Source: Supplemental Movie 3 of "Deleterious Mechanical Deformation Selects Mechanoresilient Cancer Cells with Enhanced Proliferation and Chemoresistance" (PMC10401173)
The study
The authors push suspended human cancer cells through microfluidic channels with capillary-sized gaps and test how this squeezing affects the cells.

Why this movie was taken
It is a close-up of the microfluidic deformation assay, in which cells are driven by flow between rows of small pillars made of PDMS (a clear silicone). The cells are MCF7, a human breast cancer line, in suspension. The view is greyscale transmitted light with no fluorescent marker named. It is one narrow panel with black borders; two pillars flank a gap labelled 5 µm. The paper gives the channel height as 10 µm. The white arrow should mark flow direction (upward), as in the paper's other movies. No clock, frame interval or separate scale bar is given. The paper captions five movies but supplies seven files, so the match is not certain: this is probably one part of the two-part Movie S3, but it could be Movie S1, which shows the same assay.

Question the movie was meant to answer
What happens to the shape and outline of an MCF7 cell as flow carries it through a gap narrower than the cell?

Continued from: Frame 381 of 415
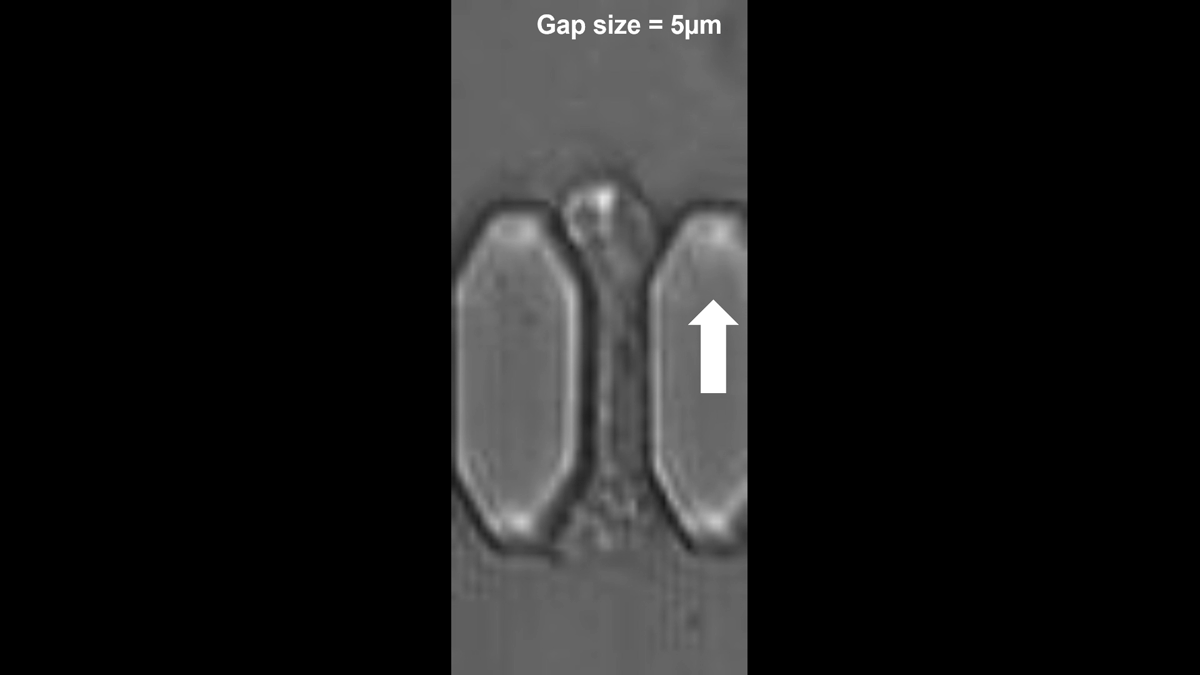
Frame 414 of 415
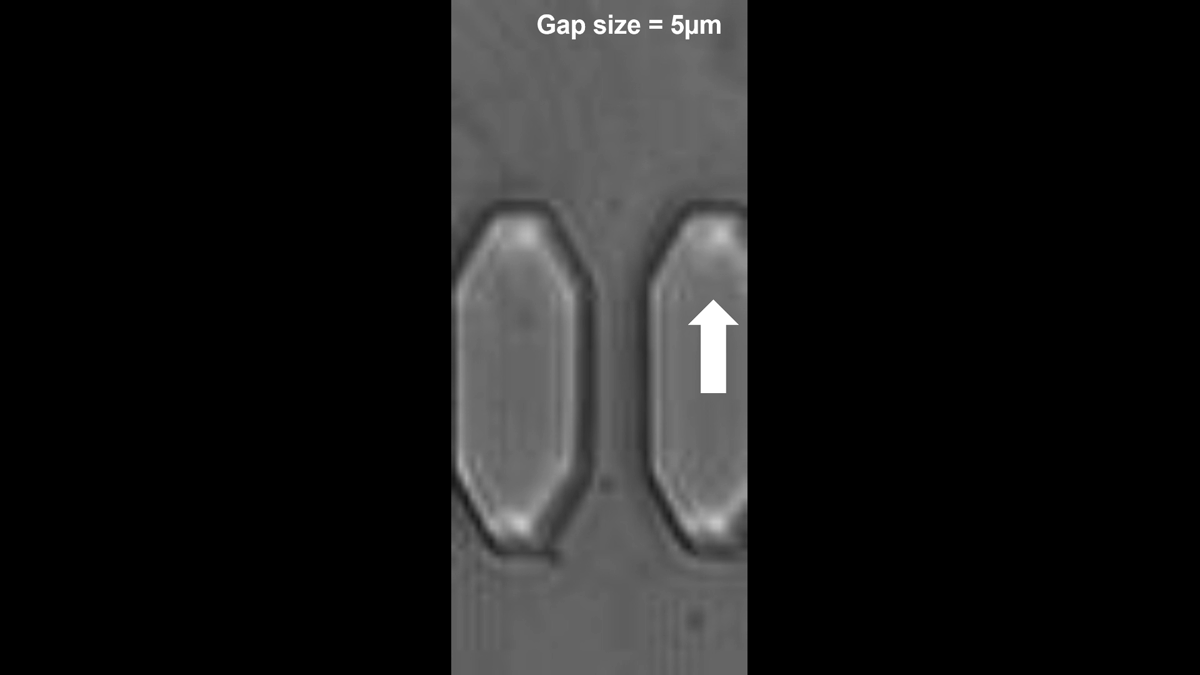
The cell breaks free of the slit in a runaway exit after its slow creep. Tip and rear begin to speed up together at about frame 390, when the head is nearly one and a half gap widths across and little is left in the funnel. By frame 409 the last granular material has left the funnel and the rear is about as narrow as the slit. The tail then sweeps through the whole slit in about four frames. The cell bends round the downstream end of one pillar as a long, curved strand that follows the flow (frames 411-413), and by frame 414 it has gone. It has therefore not rounded up by the time it leaves view: its elongated shape outlasts the squeezing force, at least over these few frames.

The exit supports the rear bulb as the main brake. Wall friction now looks less important than I allowed, because the cell still filled most of the slit just before its sudden exit. Cortical tension probably switched from hindering to helping: with the head wider than the tail, tension should push contents forward, adding to flow. A nucleus clearing the slit remains possible but unseen.

Streaky texture reaches the head's smoother side before release, favouring cytoplasm over a clear bleb, though older blebs can fill too. No sizeable fragment remains in the slit, so the cell probably left whole; its membrane integrity and later rounding are not shown.

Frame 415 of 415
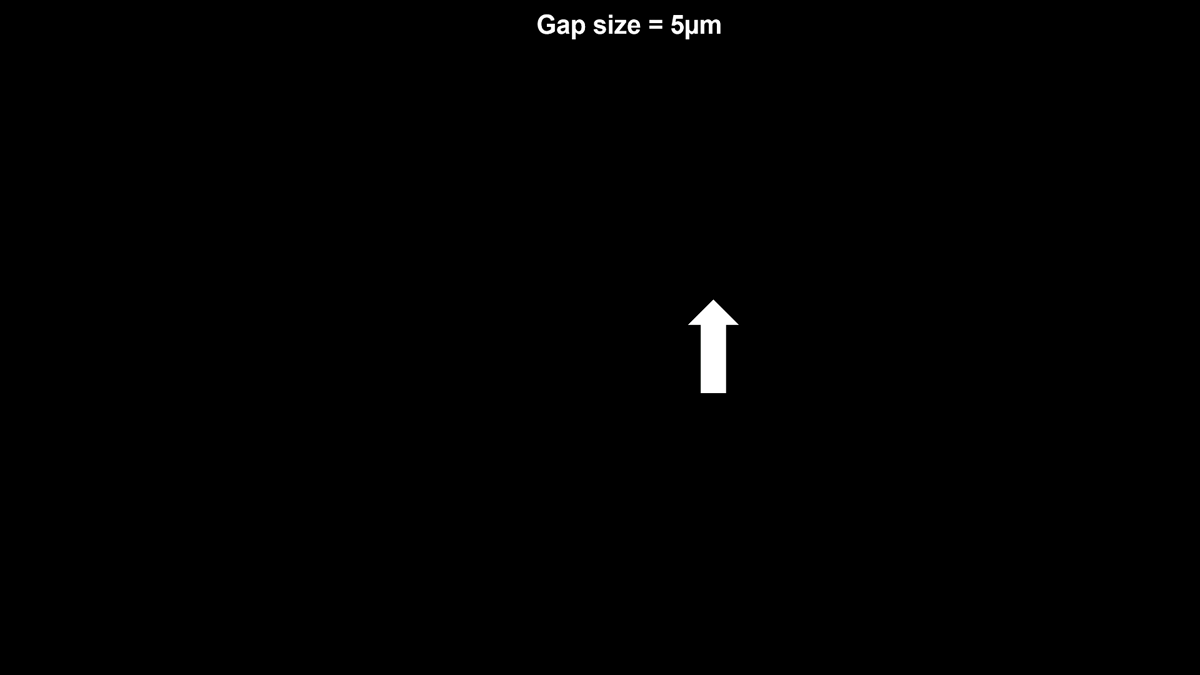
The last frame shows nothing of the cell: the image is blank apart from its labels, so the recording has ended and this is not a biological change. Recovery after release therefore remains unobserved.

Over the whole movie, the MCF7 cell answers the question by elongating into a slit-width column, creeping through as its rear bulb is drawn in, swelling at the exit and then leaving abruptly as a bent strand. That sequence fits a viscoelastic body whose cortex and cytoskeleton yield slowly until little material is left to narrow. Measured against the pillars, which sway in the view together with the cell, progress is smooth apart from the jump near frame 355 and the final runaway. A change in driving pressure, for example as neighbouring gaps plug or clear, could explain that jump as well as the cell can, and with no frame interval the true speeds are unknown.

The outline stayed largely smooth, without a distinct bleb, though the head's smoother side remains ambiguous. In the same study's recording of an MCF7 cell that ruptures in this gap, the front is an optically clear, granule-free dome; here granules reach the front early and the head is largely granular. Whether the nucleus limited passage, or the cortex or membrane was damaged, would need fluorescent markers and footage after release.

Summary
A suspended MCF7 cell passes a slit narrower than itself by flowing like a viscoelastic body: pressure drives it forward while cortex, cytoskeleton and probably nucleus resist. At frame 1 its faint front is already about halfway along the slit and its granular body fills the funnel. Entry is fastest until about frame 7, then decays smoothly into creep by about frame 60, with inner granules outrunning the tip. From then to frame 353 the cell translates slowly as a slit-width column, roughly 25-30 µm long if the gap is 5 µm, while its rear bulb is drawn into the funnel. Its pace falls from about 0.6 gap widths per 100 frames (frames 87-160) to about 0.2 (frames 309-349). The cap enters the widening exit by frame 160 and is a rounder dome by frame 309. An abrupt step at frames 353-357 is followed by faster passage, and the head enlarges as the rear shrinks. The cell accelerates from about frame 390, bends round one pillar as a long strand at frames 411-413 and has left by frame 414; frame 415 is blank. The rear bulb probably sets the pace, and cortical tension in the larger head probably aids the final exit. Frame interval and driving pressure are unknown.

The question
The movie answers this partly. The shape change is clear: the cell narrows to a slit-width column with a bulb behind (frames 21-160), transfers its body forward (frames 225-381), swells beyond slit width at the exit (frames 309-397) and leaves, still elongated, without a sizeable fragment remaining (frames 409-414). The outline is less certain. The front stays a smooth, continuous cap while confined, and I saw no distinct bleb. The study's recording of a rupturing MCF7 cell shows a clear, granule-free dome at the exit, unlike the granular front here; this movie is therefore probably part A of Movie S3, the cell captioned as intact. However, the emerging head has a smooth, convex flank from about frame 309 that could be a broad bleb or granule-poor cytoplasm. Without a membrane or actin marker, cortex detachment cannot be judged, and recovery after release is not recorded.

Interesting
1. Head and rear jump forward together at frames 353-357, and the cell then moves three to four times faster than before. I am confident of the step, because it remains when motion is measured against the pillars, but not of its cause. The nucleus clearing the entrance, loss of a wall contact, a pressure change or a short cut in the recording could each produce it; the steady sway of the view continues in phase across the step, which argues against a cut. The small regular advance-and-pause rhythm elsewhere in the kymograph is that sway and not cell behaviour. A nuclear lamina marker with pressure and frame-time records would test the step.

2. One refractile granule catches up with the tip by about frame 60 and then stays beside it until release near frame 410, although granules had overtaken one another earlier. The front cytoplasm may have become more gel-like, or the granule may be held near the cortex. Confidence is moderate in its persistence, low in the cause. Labelled organelles or tracer beads, with and without actin disruption, would help.

3. The head swells asymmetrically, with granules on one side and a smoother flank on the other. This could be local cortex weakening, or merely uneven flow. Confidence in the asymmetry is moderate, in its cause low. Membrane, F-actin and nuclear markers imaged through release would distinguish these.

